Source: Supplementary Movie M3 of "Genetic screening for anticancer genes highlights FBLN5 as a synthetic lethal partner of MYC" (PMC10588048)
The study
The authors look for human genes that, when overexpressed, affect the survival of transformed cells differently from that of normal cells. They compare COS-7 cells (SV40-transformed) with the parental CV-1 monkey kidney line, and follow up one candidate, FBLN5.

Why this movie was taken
It is the positive control of a set of three COS-7 movies (FBLN5, luciferase as negative control, tBID). tBID is a known apoptosis inducer. Cells were co-transfected with GFP and tBID plasmids at 1:4; GFP serves as a reporter of transfected cells, and not every cell need be transfected. Left panel: transmitted light (labelled BF; the methods say phase contrast). Right panel: GFP fluorescence in grey, same field. Wide-field microscope, 37 °C, 5% CO2; imaging was started about 8 h after transfection. The printed clock runs from 0 to 5180 min, about 20 min per frame. Scale bar 50 µm.

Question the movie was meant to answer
How do the shape and condition of the cells, and the GFP signal, behave over time after transfection with GFP and tBID?

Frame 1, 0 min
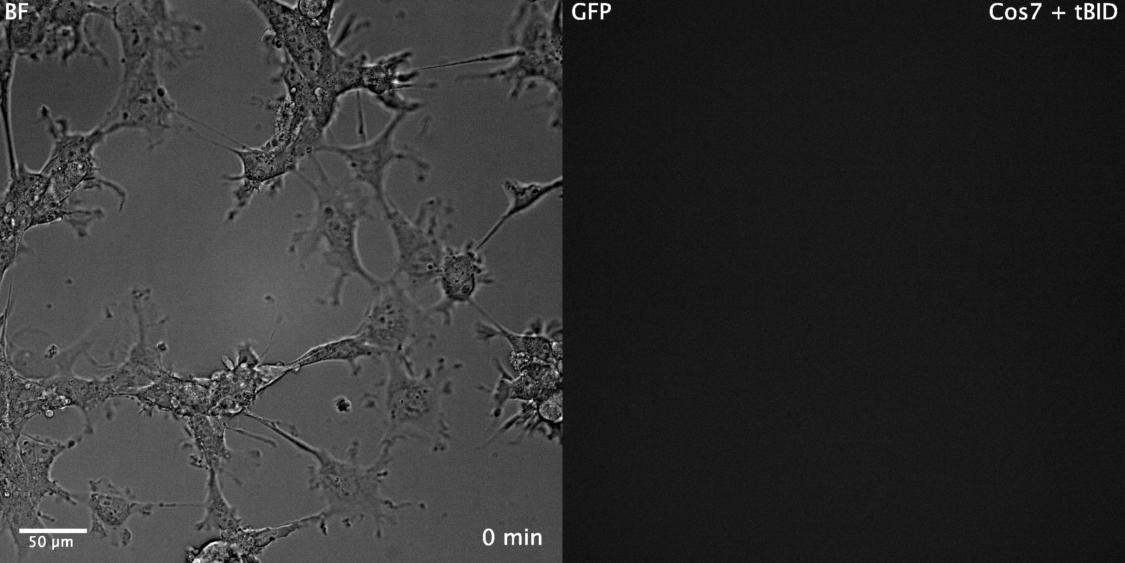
COS-7 cells are kidney fibroblast-like cells that spread on the dish through focal adhesions and actin-rich protrusions. Their SV40 large T antigen disables p53 and Rb, but tBID should act downstream of that block. It is the already-cleaved, active form of BID, so it needs no death-receptor signal. From other work, it moves to mitochondria and activates BAX and BAK, which permeabilise the outer membrane; released cytochrome c then drives caspase activation, with shrinkage, blebbing and detachment. The experiment asks whether cells making tBID follow this course, with co-transfected GFP marking probable tBID expressers.

About 8 h after transfection, most cells are still attached and alive-looking. Many are thinly spread with visible nuclei, and they join into branching cords around cell-free areas, linked by long, thin processes. Others are compact, granular and piled into clumps with spiky edges, and a few are rounded. That could reflect crowding, partial retraction or stress from transfection; this single frame cannot separate these, nor assign them to tBID.

No cell shows GFP above background, so the reporter has probably not yet been made and matured in detectable amounts. Transfected cells therefore cannot yet be identified, and tBID, which is not imaged, could already be present at low levels.

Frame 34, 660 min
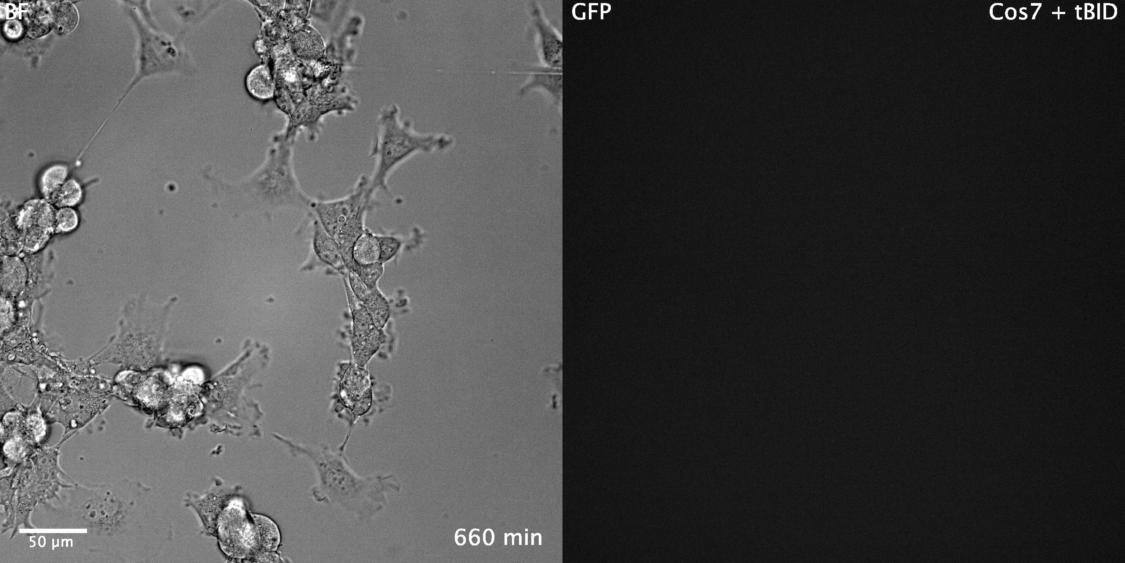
The COS-7 cells both divide and pull the branching network into tighter clumps and cords. A cell at the edge of the cell-free area rounds by 40 min with a bar of aligned chromosomes, is two daughters with separate chromosome plates at 60 min, and both daughters are respreading by 80–120 min. T antigen's block of p53 and Rb favours such cycling, and rounding here need not mean injury.

Clumps thicken by 120–220 min, while some neighbours stay thinly spread. In the side cord, spindle-shaped cells at 460 min become spheres by 480–500 min; one is two joined bodies by 520 min, and the string of beads at 560 min, flatter with spiky edges by 660, is probably partly new daughters. Bridges across the cell-free area break between 560 and 640 min, probably because actomyosin tension outruns adhesion.

In the clumps, rounded cells could reflect tBID-driven apoptosis, crowding or transfection stress; most are cell-sized and unfragmented, so death is not established.

GFP is still absent about 19 h after transfection, making simple maturation delay less convincing. Low transfection, insensitive display, or tBID stopping expressers before GFP accumulates remain possible.

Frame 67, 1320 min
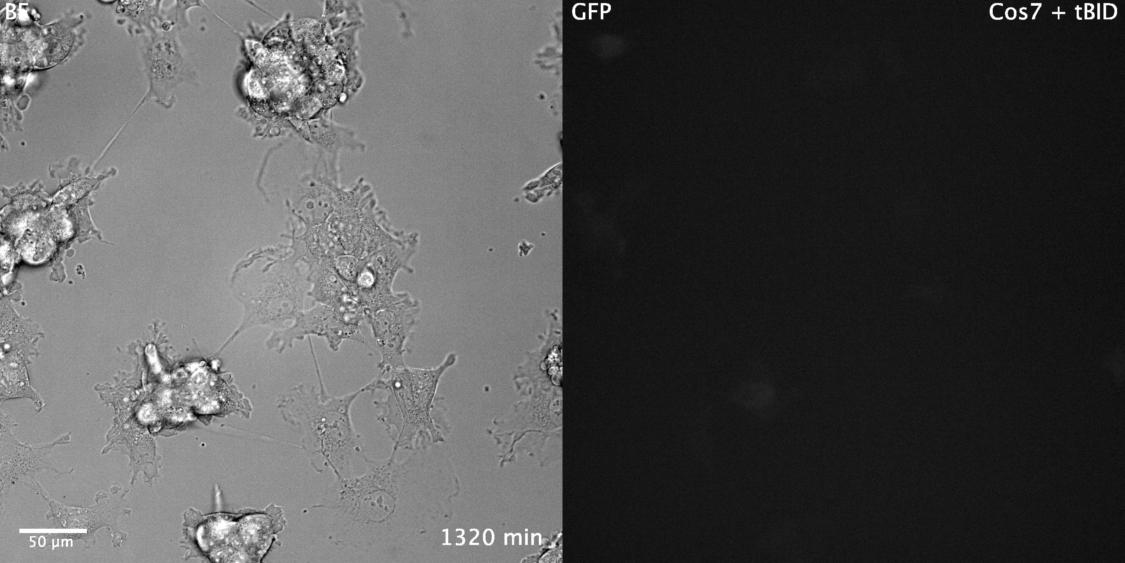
Two behaviours now diverge: the COS-7 cells of the central cord flatten into a broad sheet, while the clumps stay compact and refractile. Division continues in the cord: a spiky, spread cell at its top is a sphere by 680 min and two smaller bodies by 740. The cord widens from about 880 min, and a vacuole-bearing cell beside the lower clump moves toward it, opening a wide, thin lamella by 1200 min. This takes working actin protrusion and new adhesion, so these cells are alive; they may be untransfected or making too little tBID. Around the lower clump, side tethers thin or break, yet ruffled skirts still spread from its base and its rounded cells rearrange, so it is not simply a dead aggregate.

GFP finally emerges, very faintly: in a cell at the upper-left clump by about 1000 min and in the lower clump by about 1100 min, so expression is late and weak. In the luciferase movie of the same set, GFP is detectable within about 2 h of the start. The delay could mean tBID limits synthesis or removes strong early expressers, but transfection efficiency and display may differ. The clumps' rounding may be apoptotic, but no clear fragmentation establishes death.

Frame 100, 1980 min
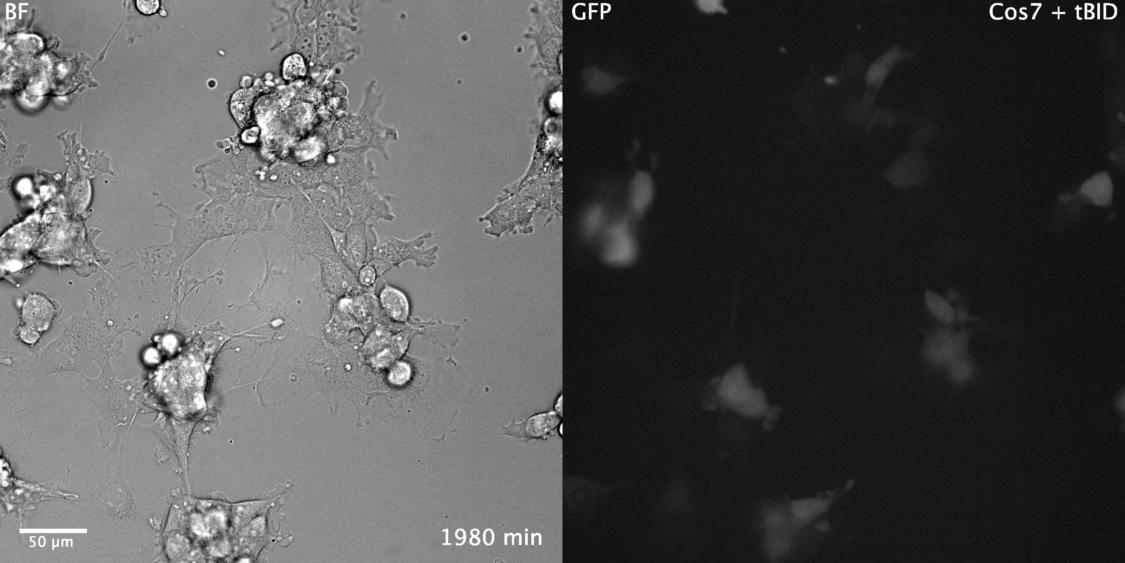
Transfected COS-7 cells are now visibly making protein: GFP rises steadily from about 1440 min and by 1980 min fills cells in several clumps, the former central sheet and the right edge. These expressers were therefore not promptly killed.

Some of them divide. Paired spheres with chromosome plates in the sheet at 1640 min respread, and a faintly GFP-positive sphere below the sheet at 1760 min is two bodies by 1800, so the rounding at the sheet's far end is at least partly mitotic. A left-side sphere without GFP stays round from 1620 to 1700 min, then splits into three bodies by 1740. This fits a tripolar division; in other cells p53 loss makes multipolar mitosis commoner (PMC3208627), and T antigen disables p53.

Death-like blebbing also begins. A GFP-negative cell near the lower left rounds by 1580 min and is a cluster of bubbles by 1660–1680, a classic apoptotic form. The upper clump sprouts blebs from about 1720 min. A spread, GFP-positive cell near it at 1760 rounds by 1880, blebs violently at 1900–1940 and is a sphere by 1980. That is the best tBID candidate so far, though disturbed mitosis is possible.

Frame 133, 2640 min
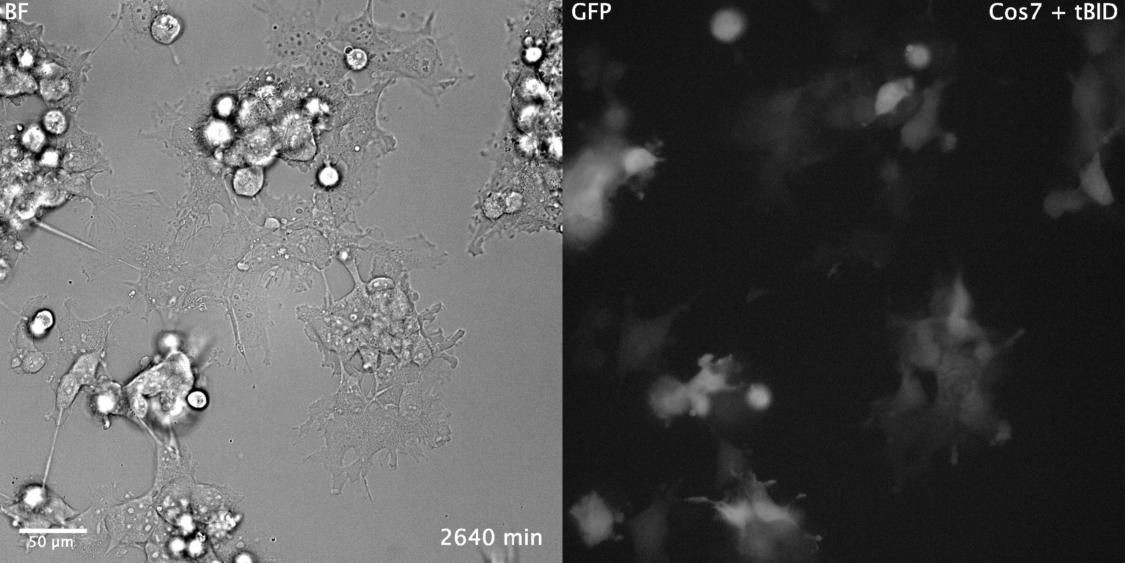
Apoptosis-like blebbing now appears plainly in GFP-positive COS-7 cells, while other expressers divide and spread. Left of the lower clump, a spread, dim expresser contracts by 2340 min, is covered in blebs at 2360 and stays a bubbling cluster to 2460, keeping its GFP. Above the sheet, another cell fragments into blebs at 2240–2300 min and then rounds into a lasting refractile sphere with faint GFP. This sequence fits caspase-driven contraction with membranes still sealed, as tBID should cause.

One bright sphere near the top and another beside the lower clump stand out by 2200–2220 min and persist to 2640, over seven hours and too long for ordinary mitosis; retained GFP argues that they have not ruptured.

Not all dying cells express: on the left, the largest of the three bodies from the three-way split blebs at 2320–2360 min with little or no GFP, perhaps because of a faulty mitosis, while its neighbours stay attached.

At the sheet, dim expressers round and split at 2140–2200 and 2260–2300 min, and the far-end cells flatten from about 2100 min into a broad, ruffled patch. GFP keeps climbing, probably by continued synthesis and perhaps T-antigen-driven plasmid replication.

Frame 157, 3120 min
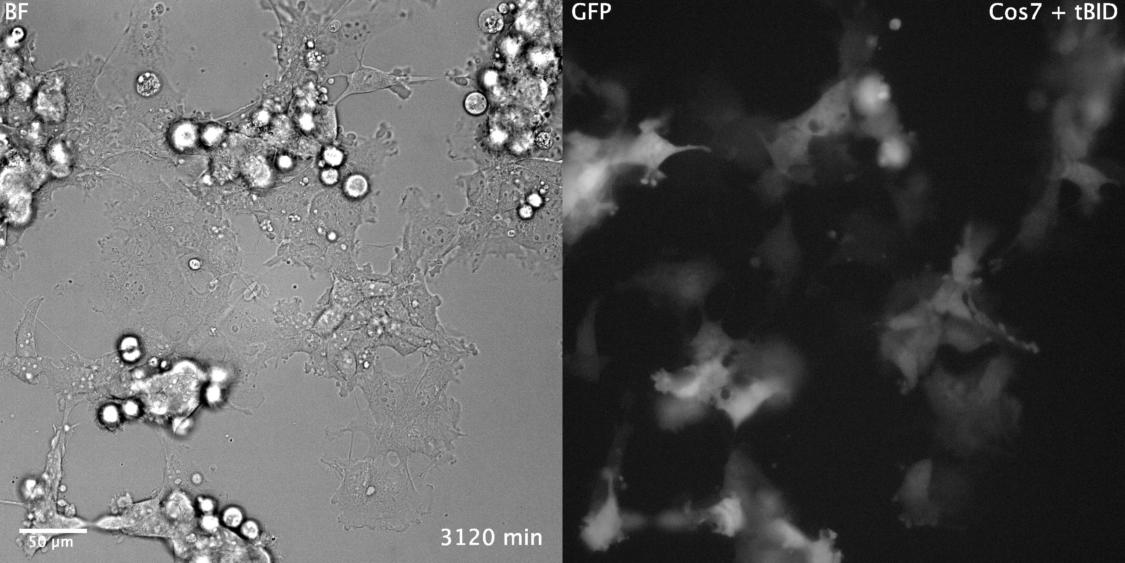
GFP-positive COS-7 cells again take opposite fates, division and death. Beside the lower clump, a spread, faintly GFP-positive cell rounds up by 2720 min, is two bodies by 2780, and at 2800 these are joined only by a thin bridge. They separate, the nearer one is flat by about 2880 min and the other by about 2960, fitting mitosis, cytokinesis and respreading. This cell probably received little or no working tBID; GFP marks transfection, not a lethal tBID dose.

The long-lived sphere near the top goes the other way. It holds bright GFP to 2720 min, has lost it at 2740, one frame later, and remains as a granular ghost to 3120 min. Loss of soluble GFP within 20 min points to plasma-membrane rupture, probably secondary necrosis after apoptosis in a culture without phagocytes. A smaller GFP-positive sphere beside the upper clump does the same between 2840 and 2860 min. Because the top sphere probably arose from the GFP-positive cell that blebbed near 1900 min, tBID killing is a good candidate, but not proven.

Meanwhile surviving expressers brighten, and the sheet spreads toward the right-hand clump.

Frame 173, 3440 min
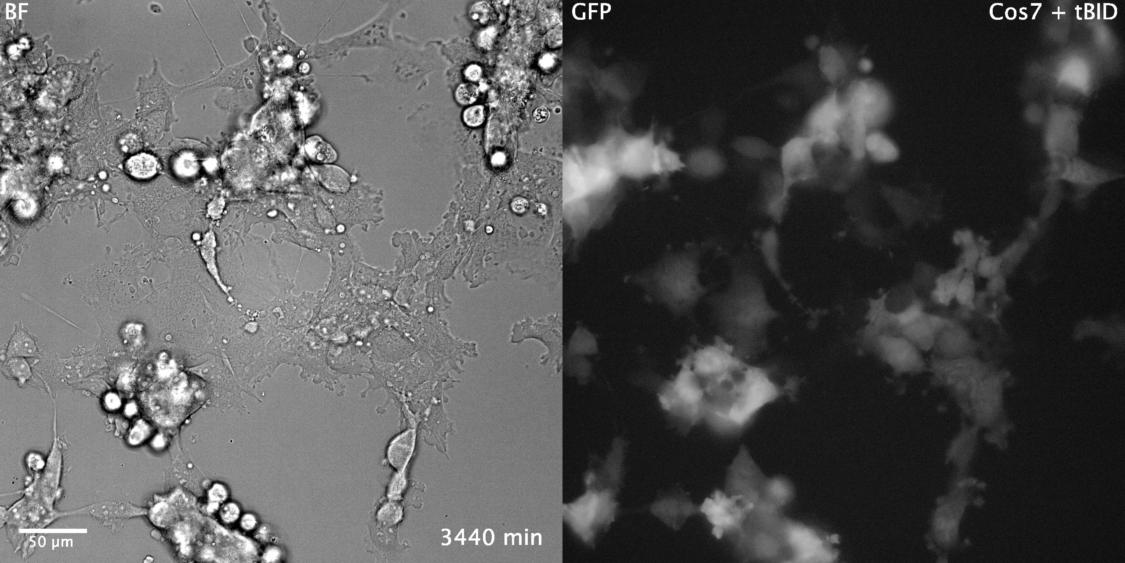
Some COS-7 cells now withdraw from the dish to die or detach, while others round up to divide. At the sheet's free lower end, the spread cells contract from about 3300 min into a smooth oval by 3360; at 3400 min paired dark and light bands cross it, probably separating chromosomes, and by 3420 it is split into compact bodies. A second oval rounds just above by 3440 min with a faint bar across it. The row of bodies on a stalk is thus mainly mitotic, with dim GFP in the rounded cells and brighter GFP in a flat neighbour.

Below the upper clump, a faint, flat expresser narrows into a spindle by 3280–3340 min and by 3440 trails a thin, beaded tail, a likely sign of adhesions failing faster than the rear membrane is withdrawn. Between the two upper clumps, a pointed process retracts by 3340 min, and a cell stretched across the gap at 3380 becomes a compact oval. Actomyosin contraction probably drives this; caspase-cleaved ROCK1 could strengthen it if tBID is acting, but retained GFP and little fragmentation mean death is not shown.

The paired spheres beside the lower clump turn granular by 3340 min, a better candidate for death. Expressers form a fuller bridge to the right-hand clump.

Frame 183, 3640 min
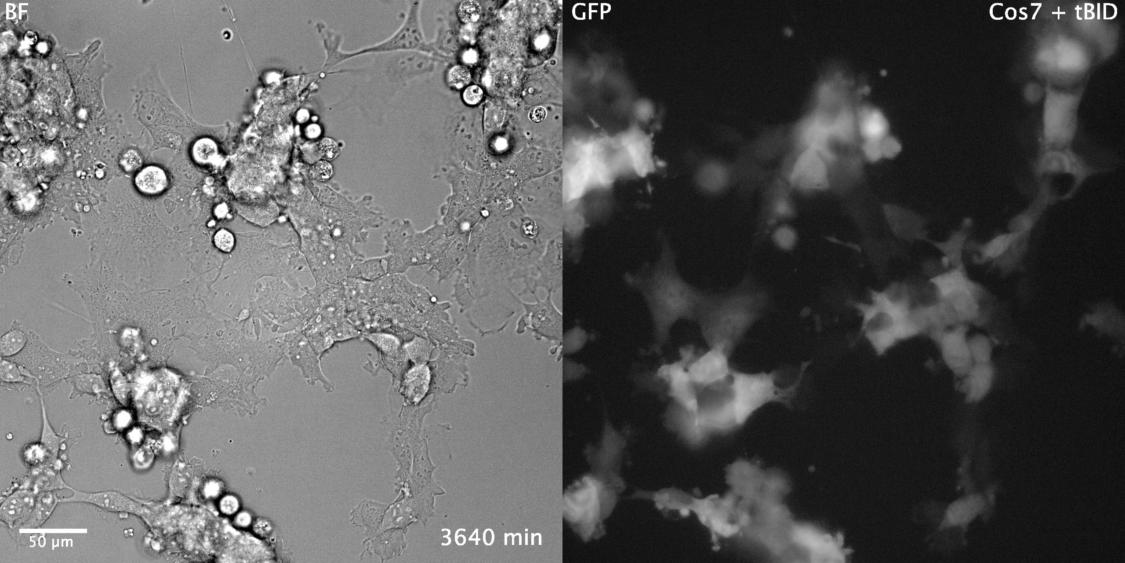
The COS-7 expressers at the sheet's free edge go through a run of divisions. The barred oval on the stalk splits in two between 3460 and 3480 min, and its daughters lengthen into spindles and respread. Three GFP-filled cells at the sheet's lower edge then round by 3540–3560 min; one shows a bar across its middle at 3560 and is two bodies at 3580, the next splits by 3600, and the last by 3620. By 3640 min some daughters are already flattening. Splitting within one frame, with even GFP in each daughter, fits cytokinesis, so these cells have a working spindle, contractile ring and adhesions despite clear GFP. They probably make little effective tBID.

The spindle below the upper clump behaves differently: it loses its beaded tail by about 3480 min and is a smooth sphere by 3540, still so at 3640. Its rear evidently detached and cortical tension rounded it. Retained GFP argues against rupture; apoptosis remains possible but unshown.

Expressers at the lower clump's base replace ragged edges with smooth, pointed ones, implying adhesions under tension. Beside the upper clump, rounded cells become granular by 3580 min, possibly dying, but keep their GFP.

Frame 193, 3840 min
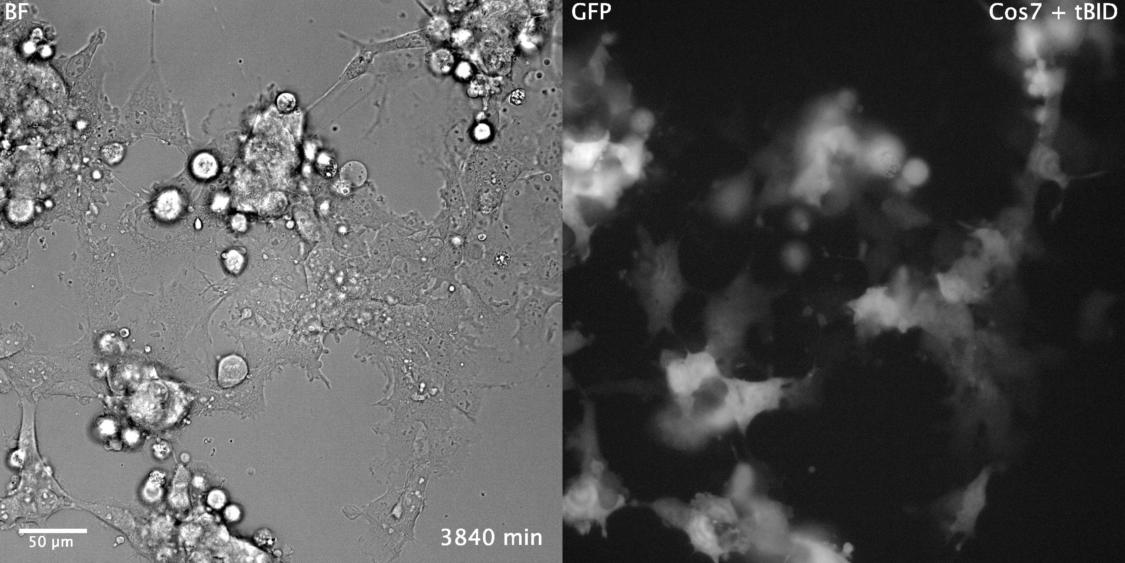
The COS-7 daughter cells at the sheet's edge finish respreading: their rounded bodies flatten from about 3660–3680 min and merge into a thin sheet by about 3780. Their GFP dims as it spreads through thinner cells, without evidence of leakage, so these expressers have divided and readhered.

Beneath the right-hand clump, a broad expresser goes the other way. It narrows from about 3740 min, blebs along its length at 3800, and by 3840 is a set of bright, GFP-filled lumps. This fits apoptotic contraction and blebbing with membranes still sealed, and is one of the better tBID candidates; a paler expresser beneath it stays attached.

Beside the upper clump, a smooth, pale, GFP-filled sphere balloons from a granular cell by about 3700 min and persists. It is probably a giant bleb or swelling dying cell whose membrane still holds protein.

By contrast, a cell without obvious GFP near the lower clump goes from flat at 3800 min to a large sphere with a bar across its middle at 3820–3840, probably aligned chromosomes, so this rounding looks mitotic.

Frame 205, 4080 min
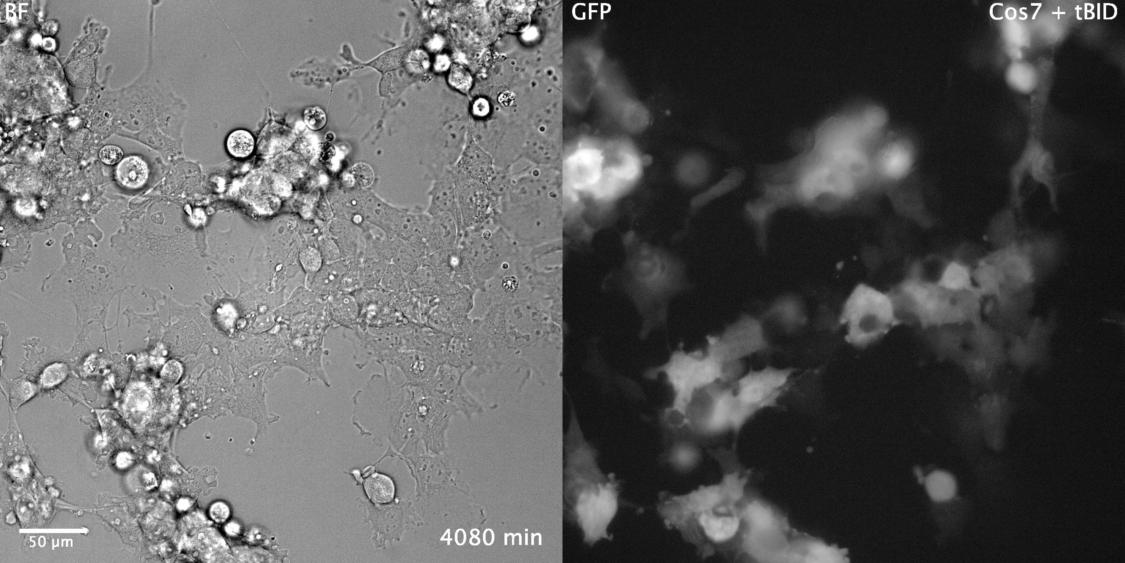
Division and death now run side by side in the COS-7 culture. The large sphere near the lower clump splits into two smaller bodies by 3880 min and they flatten out of view by about 3920 min, which supports the mitotic reading. At the left edge, a cell without obvious GFP rounds by 4040 min and becomes two adjoining bodies by 4080 min, probably another division.

By contrast, the pale sphere beside the upper clump keeps its GFP to 3880 min, dims sharply by 3920 and loses it by about 3960, leaving a granular ghost. This strengthens the swelling-death interpretation: its membrane probably ruptured, as in secondary necrosis, though tBID remains unproven as the cause.

The expresser at the sheet's free lower end withdraws its processes from about 3920 min and is a GFP-filled sphere with small peripheral blebs or retraction remnants by 4080. Mitosis, detachment and early apoptosis all remain possible. In the sheet, a bright expresser develops a round GFP-poor area, perhaps a vacuole.

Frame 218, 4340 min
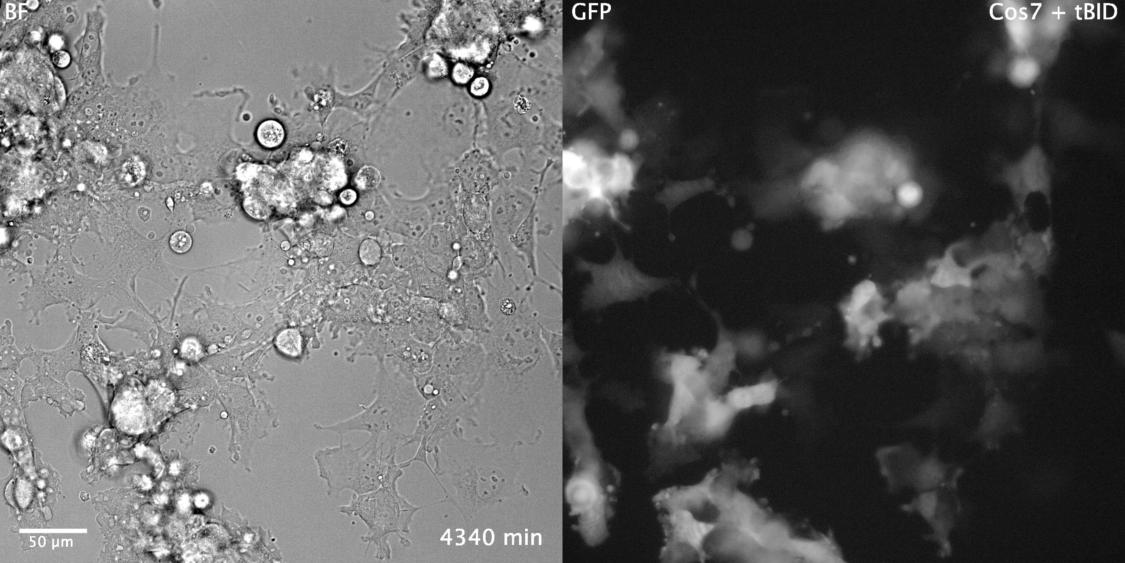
The COS-7 expresser at the sheet's free end turns out to be dividing: its GFP-filled sphere is cleft into two lobes at 4120 min, is two bodies at 4140, flattens rapidly by 4160 and becomes separate, spiky, spread patches by 4340. That resolves my earlier uncertainty in favour of mitosis and again shows that GFP does not guarantee a lethal tBID dose.

Death continues alongside. The large sphere between the upper clumps, round since about 3480 min, holds steady GFP to 4160, has lost it at 4180 and is a granular, irregular ghost from then on. Twelve hours as a sealed sphere and then leakage within one frame suggest late membrane rupture, as in secondary necrosis. A GFP-filled body rounds off from a process below the upper clump at 4120 min; by 4340 it is granular but still holds GFP, so it may be a dying cell or a large fragment.

The vacuole-bearing expresser turns ragged and narrows, its GFP-poor area opening into notches. Contraction or early death are both possible. Elsewhere, a lower-clump expresser extends a long process toward a neighbour, so adhesion and actin dynamics still work there.

